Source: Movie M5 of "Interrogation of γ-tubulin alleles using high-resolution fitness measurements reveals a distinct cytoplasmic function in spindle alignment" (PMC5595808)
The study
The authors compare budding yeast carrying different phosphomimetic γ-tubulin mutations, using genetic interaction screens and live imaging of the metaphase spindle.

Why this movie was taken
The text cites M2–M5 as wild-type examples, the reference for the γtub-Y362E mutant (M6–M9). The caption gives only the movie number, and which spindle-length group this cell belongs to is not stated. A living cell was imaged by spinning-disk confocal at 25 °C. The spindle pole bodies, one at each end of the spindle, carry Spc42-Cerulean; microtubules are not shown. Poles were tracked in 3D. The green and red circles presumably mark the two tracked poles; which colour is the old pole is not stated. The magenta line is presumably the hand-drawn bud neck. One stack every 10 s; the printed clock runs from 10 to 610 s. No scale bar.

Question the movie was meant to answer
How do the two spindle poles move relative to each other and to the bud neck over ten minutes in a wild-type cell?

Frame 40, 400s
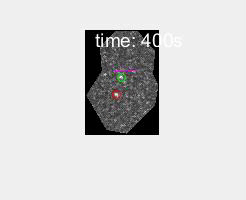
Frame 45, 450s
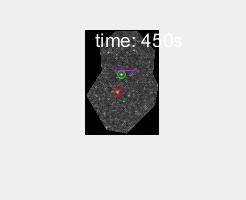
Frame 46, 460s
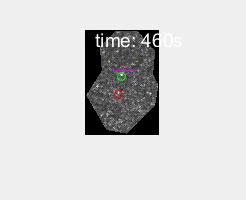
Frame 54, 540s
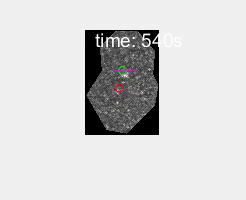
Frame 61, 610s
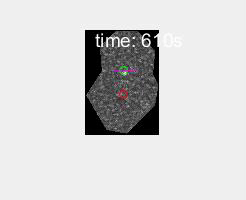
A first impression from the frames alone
The offset tracking marks suggest the spindle was still lengthening at the end, possibly the first moments of anaphase. By eye, the Spc42 spots show one increase in spacing near 580 s and then no clear growth, and the deeper spot is very faint. The printed marks give more. They run about two frames ahead of the spots by this stage: the marks at 550 s fit the spots at 570 s well. The marks printed at 550, 570, 590 and 610 s would then describe roughly 570, 590, 610 and 630 s. Their spacing grows at each of these steps, from about 1.1 to about 1.3, 1.4 and 1.5 times the first-frame spacing. This weakens my earlier preference for a metaphase fluctuation. A sustained rise that begins after the spindle aligns and reaches the neck is what cohesin cleavage and kinesin-5 sliding would produce. A tilted spindle flattening into the imaging plane, or tracking errors on a faint spot, could mimic it. The shift of the marks is inferred.

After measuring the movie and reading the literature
Slow late spindle lengthening, anaphase not shown
In this one normal yeast cell the tracking circles end about a third further apart than they began, but the growth is slow, stays within ordinary pre-division spindle lengths, is not confirmed by the faded last images, and is probably already plotted in the paper.

What would settle this is missing: the 3D tracks with true times, any image after 610 s, and a marker of cohesin cleavage. Anaphase can therefore be neither shown nor excluded in this one cell.

Before anaphase a budding yeast spindle sits near the neck, lines up with the mother-bud axis and fluctuates around 1-2 um. In M5 the tracking circles stay 16-17 px apart until about mark 44, average 18.6 px over marks 46-55 and 21.8 px over marks 57-61. The reader's ratios are right, although growth starts earlier than stated.

The offset between circles and spots is real in 5 of 5 movies measured, four wild type and one Y362E. It grows from zero to one frame near frame 17-20 and to two near 45-52. Both poles show it separately, and a reversed-lag control does not. It is a display or indexing fault, and its cause is untested. The last two circles appear to describe stacks absent from the movie.

The images support only the early part of the rise. Averages put the dim pole at 16.6 px, then 17.3 and 19.2 px by images 47-52. At marks 57-59 it is not detectable above chance (p=0.15). The late jump rests on the authors' fits.

I favour slow lengthening at metaphase length. At an inferred scale it runs at 0.1-0.3 um/min, against about 1.1 um/min for fast anaphase, and final length and variation lie within the paper's wild-type spread. Brief rises as large in proportion occur in 3 of 3 other wild-type cells. The evidence against me is that M5 has the largest absolute and longest-sustained rise of the four: 3.09 px against at most 2.59, and an 18-frame slope of 0.28 against at most 0.24. M4 also lengthens late, M2 and M3 shorten. So late growth is not a general feature of these cells, and M5 might be leaving metaphase as the record stops.

The source paper probably plots this already: in Fig. 4e one aligned wild-type cell lengthens in 3D to about 1.64 um, latest points longest. M5 matches best, by inference; my scale overshoots that maximum slightly, so the match is imperfect. Fig. 5 shows other cells and no length trace. What is left as new is a caution: in M2-M5 and M8, circles and images should not be read as simultaneous after about frame 17.

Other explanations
(1) Anaphase onset in the last seconds (about 17%), 1 of 4 wild-type cells at most. For: M5's sustained rise is the largest of the four, aligned and at the neck, and still climbing. Against: about a quarter of the fast rate, metaphase length, no marker. The first 10-30 s cannot be excluded.
(2) Late jump mostly tracking error on the faded pole (about 15%). For: no detectable red pole at marks 57-59, missing circle at 56, missing or erratic late marks in M3. Against: marks 57-61 are all longer than any earlier ones, and the averaged spot had already moved to 19.2 px in images 47-52.
(3) A tilted spindle flattening into the image plane as main cause (about 3%). For: the marks are 2D. Against: 3D length rises in Fig. 4e, if cell 1_3 is M5.
(4) The mark shift making the rise: excluded, since re-timing both marks together leaves their spacing unchanged.

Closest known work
PMC5595808 (source, opened): Fig. 4e plots rising 3D length in an aligned wild-type cell, probably this one; same lengthening, no claim of anaphase. PMC5192431 (Anaphase B review, opened at passages): yeast spindles elongate fast (0.018 um/s) then slowly (~0.006 um/s), citing Yeh et al. 1995; the M5 rise is slower than the fast phase and far smaller. PMC3584997 (opened at passages): CDK and cohesin control of elongation, spindles over 3 um scored as elongated; M5 does not approach this. PMC5895576 and PMC4877575 (opened at passages): alignment before anaphase and Cin8 motility; no comparable trace in what I read. Left as new: only the mark-image shift, a technical note.

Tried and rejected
Duplicated images as the cause of the lag: none found (the first test was spoiled by the mask edge; redone in a check, maximum noise correlation 0.17). Marks skipped where a pole was missed: unlikely, since steps fall at similar frames in five movies and a missed pole is simply not drawn. Mark-independent two-spot detection often fails on the red pole after about image 32. Spot width (sigma 1.1-1.3 px) suggests similar zoom but gives no microns. Against my scale: one taken from M4 (about 0.079 um/px) would put M5's last mark near 1.9 um, above the 1.64 um maximum in Fig. 4e, so the scale, the cell match or the last mark is imperfect. Even the 0.072 um/px scale gives 1.72 um for the last mark.

